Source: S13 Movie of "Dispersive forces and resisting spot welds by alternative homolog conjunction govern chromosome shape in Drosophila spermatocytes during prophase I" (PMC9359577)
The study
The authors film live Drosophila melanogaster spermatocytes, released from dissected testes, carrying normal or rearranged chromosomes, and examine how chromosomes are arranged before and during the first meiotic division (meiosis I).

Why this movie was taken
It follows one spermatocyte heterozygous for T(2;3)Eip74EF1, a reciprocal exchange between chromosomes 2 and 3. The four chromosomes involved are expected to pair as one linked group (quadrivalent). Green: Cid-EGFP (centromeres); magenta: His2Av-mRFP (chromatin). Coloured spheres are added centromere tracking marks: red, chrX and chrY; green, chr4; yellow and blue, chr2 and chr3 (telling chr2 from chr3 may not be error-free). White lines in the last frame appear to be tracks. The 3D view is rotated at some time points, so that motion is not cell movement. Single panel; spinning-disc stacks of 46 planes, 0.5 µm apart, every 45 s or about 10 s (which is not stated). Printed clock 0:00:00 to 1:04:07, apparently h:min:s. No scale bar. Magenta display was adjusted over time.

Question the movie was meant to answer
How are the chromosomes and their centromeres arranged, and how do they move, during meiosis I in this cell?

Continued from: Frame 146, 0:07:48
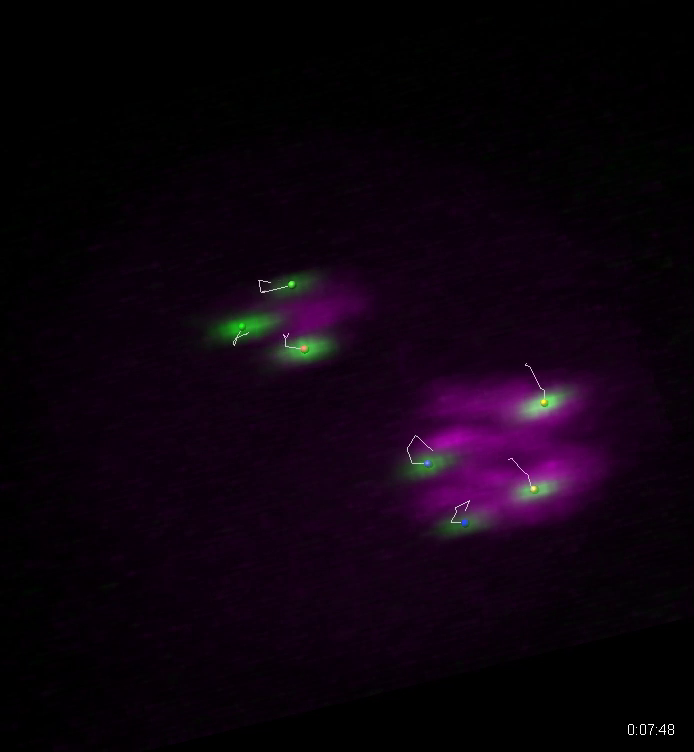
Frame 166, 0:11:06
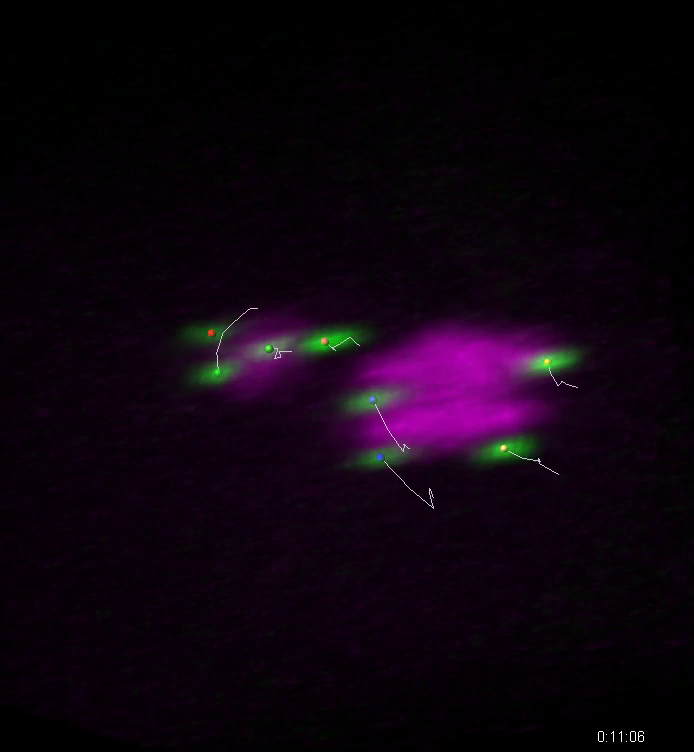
The spermatocyte is moving into prometaphase I: its envelope becomes permeable, its chr2–chr3 chromosomes condense further and they begin to travel as a unit. After a brief view turn, the loose His2Av strands merge by 9:54 into one dense mass with all four centromeres at its edge. Over the same two minutes the sharp nuclear outline blurs, and diffuse His2Av falls inside the nucleus while rising outside it, as expected when nuclear histone leaks out. Between 9:54 and 11:06 all four chr2–chr3 centromeres shift broadly the same way, narrowing the gap to the smaller mass; the blue-marked pair moves farthest.

This is probably not yet kinetochore capture. In normal spermatocytes centromeres make only limited, concerted movements for about five minutes after envelope breakdown, and growing microtubules can sweep chromosomes together without kinetochores (PMC5957430). Drift may add to it, and the spindle is unlabelled.

A second sex-chromosome centromere now appears beside a chr4 focus, giving eight foci. It separates from that unusually bright focus while the marked sex-chromosome focus stays single, so X and Y centromeres were probably never joined here. They now flank the smaller mass, as expected of an XY bivalent, with the other chr4 centromere over its chromatin.

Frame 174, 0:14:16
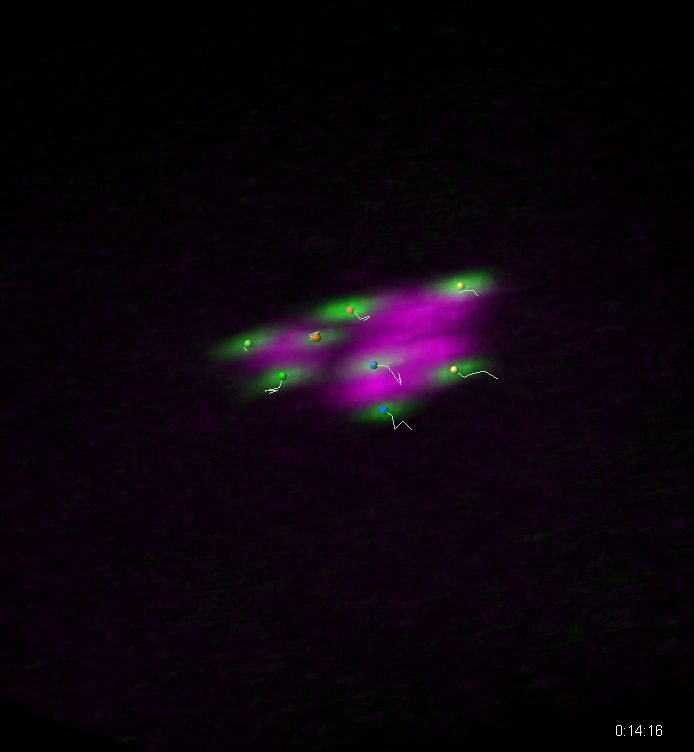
The spermatocyte is gathering its chromosomes in prometaphase I, but its centromeres are not yet stably bi-oriented. All groups first shift the same way until about 12:17, partly drift. The chr2–chr3 mass then narrows as the yellow-marked centromeres move inward. The blue-marked pair advances toward them around 12:41–13:05, then partly turns back by 14:16. Such reversals are typical of kinetochores gaining, losing and switching microtubules, although tumbling could also contribute. All four centromeres stay with one His2Av mass, consistent with linkage, but a cleft persists within it.

The gap to the smaller mass nearly closes, probably because both groups are being brought into one spindle. One sex-chromosome centromere travels from the outer side to the side facing the quadrivalent candidate, joining the other there, while both chr4 centromeres end up on the outer side. The flanking X–Y arrangement I noted earlier was therefore transient, or view-dependent, and not evidence of stable bi-orientation.

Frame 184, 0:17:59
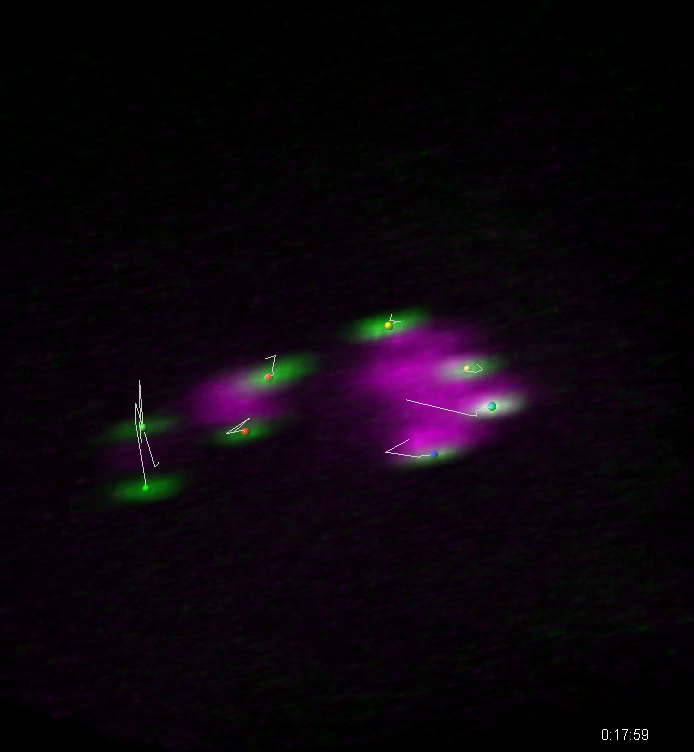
The spermatocyte is still in prometaphase I, and individual kinetochores are now being hauled around in sudden jumps, probably along spindle microtubules as attachments form and are lost. One blue-marked centromere, long on the chr2–chr3 flank facing X–Y, makes a brief trip outward and back, then crosses between 16:59 and 17:19 to the far flank beside a yellow-marked centromere. It stays there at 17:59. Such single-centromere jumps mark kinetochore–microtubule contact in normal spermatocytes (PMC5957430), although this crossing lies along the poorly resolved optical axis. One yellow-marked centromere drifts the opposite way, toward the X–Y side. The homologs are thus less paired by side, perhaps an attempt at bi-orientation. The chromatin deforms but stays continuous, as expected for a linked quadrivalent.

The smaller groups move away, so the near-closure of the gap I took for gathering was temporary. X–Y is carried outward as a whole, and by 16:15 one sex-chromosome centromere has left its partner's side for the far side of the X–Y chromatin. It only partly returns, leaving the two on different sides of that mass. The chr4 centromeres leave the X–Y mass, converge, then spread around faint His2Av, probably the chr4 bivalent being stretched.

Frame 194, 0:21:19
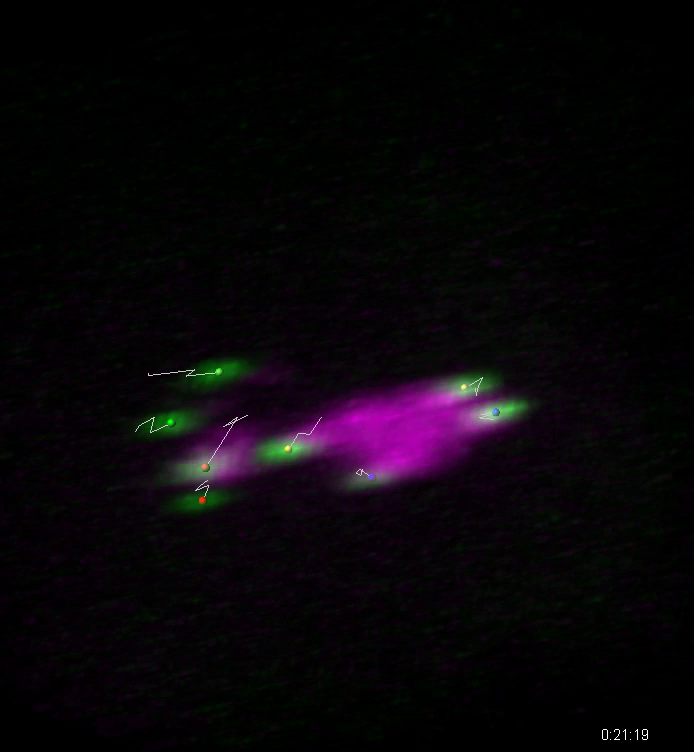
The quadrivalent candidate is approaching a two-and-two orientation, with one yellow- and one blue-marked centromere toward each end. One blue-marked centromere moves along the mass to its X–Y side between 18:39 and 18:59. One yellow-marked centromere follows by 19:39, while their respective partners stay together on the far flank.

The sides then hold and the His2Av mass draws out, narrowing across its axis, with the yellow-marked centromere leading its X–Y-facing tip. This probably reflects opposing microtubule pulls, since tension stabilises kinetochore attachments. The lengthening lies near the poorly resolved axis, but the narrowing does not. Continuous chromatin under apparent stretch favours linkage, and supports my earlier guess of attempted bi-orientation. Separated homologous centromeres fit alternate or adjacent-1 orientation, which these marks cannot distinguish. The trailing blue-marked centromere remains at the lower edge, so its attachment may be unsettled.

The other chromosomes lag: the chr4 centromeres shift past the X–Y mass together, and one sex-chromosome centromere swings toward its partner by 21:19, so X–Y is not stably bi-oriented.

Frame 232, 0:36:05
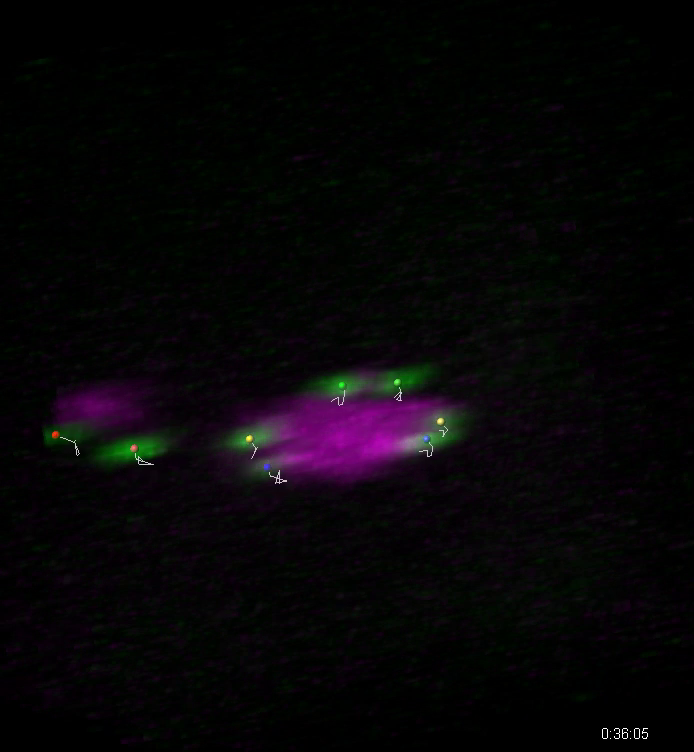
The quadrivalent candidate has settled into two-and-two bi-orientation, and chr4 has joined it. The trailing blue-marked centromere, which I called unsettled, moves out to the X–Y-facing end beside the yellow-marked one. From about 28:15 each end keeps one of each, with short tracks that double back. This steadiness, around unbroken His2Av, fits kinetochores under balanced tension on a conjoined quadrivalent.

Chr4 makes the fastest move. Between 21:19 and 21:38 both its centromeres leap together from beside X–Y to the quadrivalent's flank, already spaced along the same axis, and then hold there. Such a paired jump fits one kinetochore being hauled with its conjoined homolog in tow. They are probably bi-oriented soon after, so their earlier X–Y neighbourhood was temporary.

X–Y instead withdraws from the others. Its centromeres sit close together beside their chromatin at 25:46, then spread along that axis through 36:05. They may be starting to bi-orient, but X–Y remains unaligned, perhaps near one pole, and its signal is cut off at the edge of the imaged volume. An unaligned bivalent could keep the spindle checkpoint active and delay anaphase.

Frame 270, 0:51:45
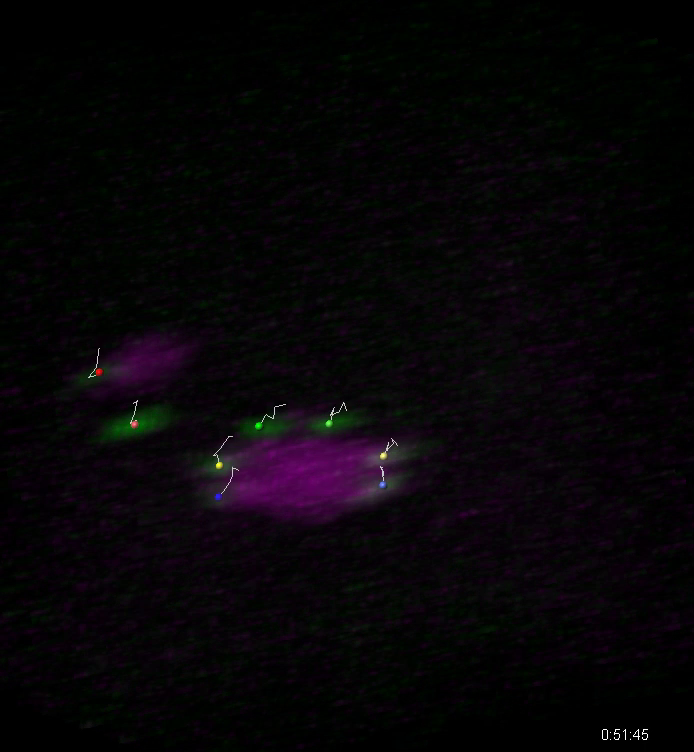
The spermatocyte is holding in a metaphase-like state: no homologs separate for over 15 minutes, while X–Y stays unaligned. The quadrivalent candidate keeps one yellow- and one blue-marked centromere at each end, and chr4 keeps its two centromeres spaced along the same axis. Stable orientation with unbroken His2Av again fits linked chromosomes whose conjunction resists opposing pulls.

The two ends also even out. Between about 41:26 and 46:23 the yellow-marked centromeres come closer, and by 51:45 both pairs span nearly the same distance. This could be tension being shared more equally, although spindle tilting into depth would also shorten the chromatin.

X–Y moves sideways relative to the quadrivalent around 43:55–46:23 without joining it. Its centromeres draw closer by 43:55 and now lie oblique to the main axis, so my suggestion that X–Y was starting to bi-orient is not supported. A normal metaphase I plate lasts 15–20 minutes (PMC7529252), whereas the chr2–chr3 centromeres here have already been steady for over 23. X–Y kinetochores probably lack balanced tension, and continued checkpoint signalling could explain the extra wait.

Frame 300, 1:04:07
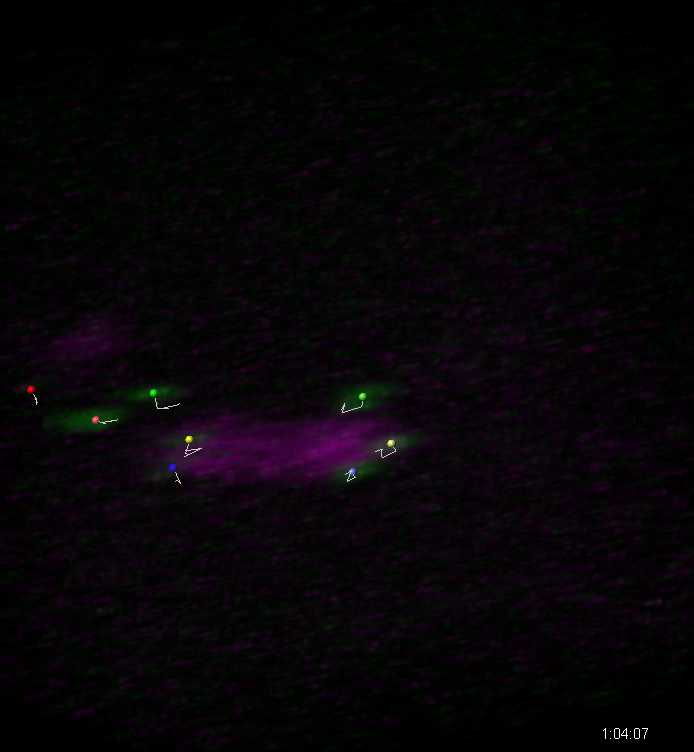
The spermatocyte ends its long wait and enters anaphase I at about 1:02:28, some 53 minutes after its envelope became permeable. Until then the chr2–chr3 and chr4 centromeres only jitter, with the chr2–chr3 ends drawing slightly closer. The chr4 centromeres then more than double their spacing by 1:04:07, so their conjunction has almost certainly been released. Other work shows that separase cleaves UNO at this step (PMC7529252).

The quadrivalent candidate starts to move within about half a minute of chr4: one yellow- and one blue-marked centromere move outward at each end, the yellow-marked spacing grows by about a third, and the His2Av mass lengthens and thins. This is the start of a two-and-two segregation, though whether alternate or adjacent-1 stays unresolved. Its chromatin is still continuous, probably because long, linked arms take longer to pull apart than tiny chr4.

X–Y never aligns. Its two centromeres stay beyond one end without parting, and neither heads for the opposite side, so both will probably go to the same daughter. If its checkpoint signal caused the wait, it delayed anaphase but did not block it. The same happens in uno mutants, whose univalents extend meiosis I by about 17 minutes before anaphase proceeds (PMC7529252).

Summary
In Drosophila male meiosis, conjunction proteins rather than crossovers hold homologs together, so opposing microtubule pulls can build tension until anaphase I. In this spermatocyte, all four chr2 and chr3 centromeres begin around one diffuse chromatin territory and jitter locally (0:00–4:23). By 7:48 the territory has condensed into a mass with its centromeres mostly at the margins, each homologous pair sharing a side. The nuclear envelope becomes permeable at about 8–10 min. The chromosomes first shift together, probably swept by the growing spindle; then, to about 23 min, centromeres jump, reverse and switch sides, probably as kinetochores gain and lose microtubules. The mass draws out by 21:19, and by about 28 min each end stably holds one centromere of each homologous pair. Chr4 leaps from the X–Y neighbourhood to the quadrivalent's flank between 21:19 and 21:38. X–Y never aligns. This metaphase-like state lasts until after 1:02:03. By 1:04:07, chr4 centromeres have separated widely and the chr2–chr3 ends are moving apart, marking anaphase I onset. Spindle and attachments are inferred, since neither is labelled.

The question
The movie answers partly. Arrangement and motion are fairly clear: shared territory (0:00:00), homologous centromeres side by side in the condensing mass (0:07:48), reorientation (0:14:16–0:23:18), then stable two-and-two orientation (0:28:15–1:02:03) and the start of segregation (from about 1:02:28). Joint movement, continuous chromatin and one territory where normal cells have two (PMC8559962) support a quadrivalent, but His2Av cannot exclude closely packed bivalents. Because the marks may confuse chr2 with chr3 and do not identify translocated centromeres, alternate and adjacent-1 orientation cannot be distinguished. Early X–Y tracking is incomplete, with one centromere unresolved until about 11 min. The movie ends before separation finishes, and one cell cannot give frequencies.

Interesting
1. Anaphase begins with X–Y unaligned and both its centromeres beyond one end (1:04:07). It comes about 53 min after the envelope opened, against about 40 min in this study's S9 cell, whose X–Y joined the plate. The checkpoint may delay rather than block anaphase: uno mutants with univalents are delayed about 17 min (PMC7529252), and mad2 loss advances normal anaphase by about 10 (PMC5957430). X–Y may nondisjoin. Confidence is high for non-alignment, moderate for a delay, and low for its cause or outcome, as X–Y is partly cut off. Test: label spindle and Mad2, film to telophase, compare normal cells and mad2 mutants.

2. Chr4 centromeres separate widely while chr2–chr3 chromatin remains continuous, although both start within about half a minute. Conjunction may be released simultaneously, with long or entangled arms resolving later. Confidence is moderate, as sampling is sparse. Test: image tagged UNO or MNM with Cid every few seconds, with and without the translocation.

3. Homologous centromeres share a side before the envelope opens, then change sides singly (about 17–23 min). The shared side is therefore probably inherited from the prophase territory, not from attachment to one pole. Normal bivalents reorient only rarely (about one event per cell, PMC5957430), so a quadrivalent may need more trial moves. Confidence is moderate for the switching, partly along the poorly resolved axis, and low for the mechanism. Test: label kinetochores and microtubules, count reorientations per centromere in quadrivalents and normal bivalents, and inhibit Aurora B acutely.

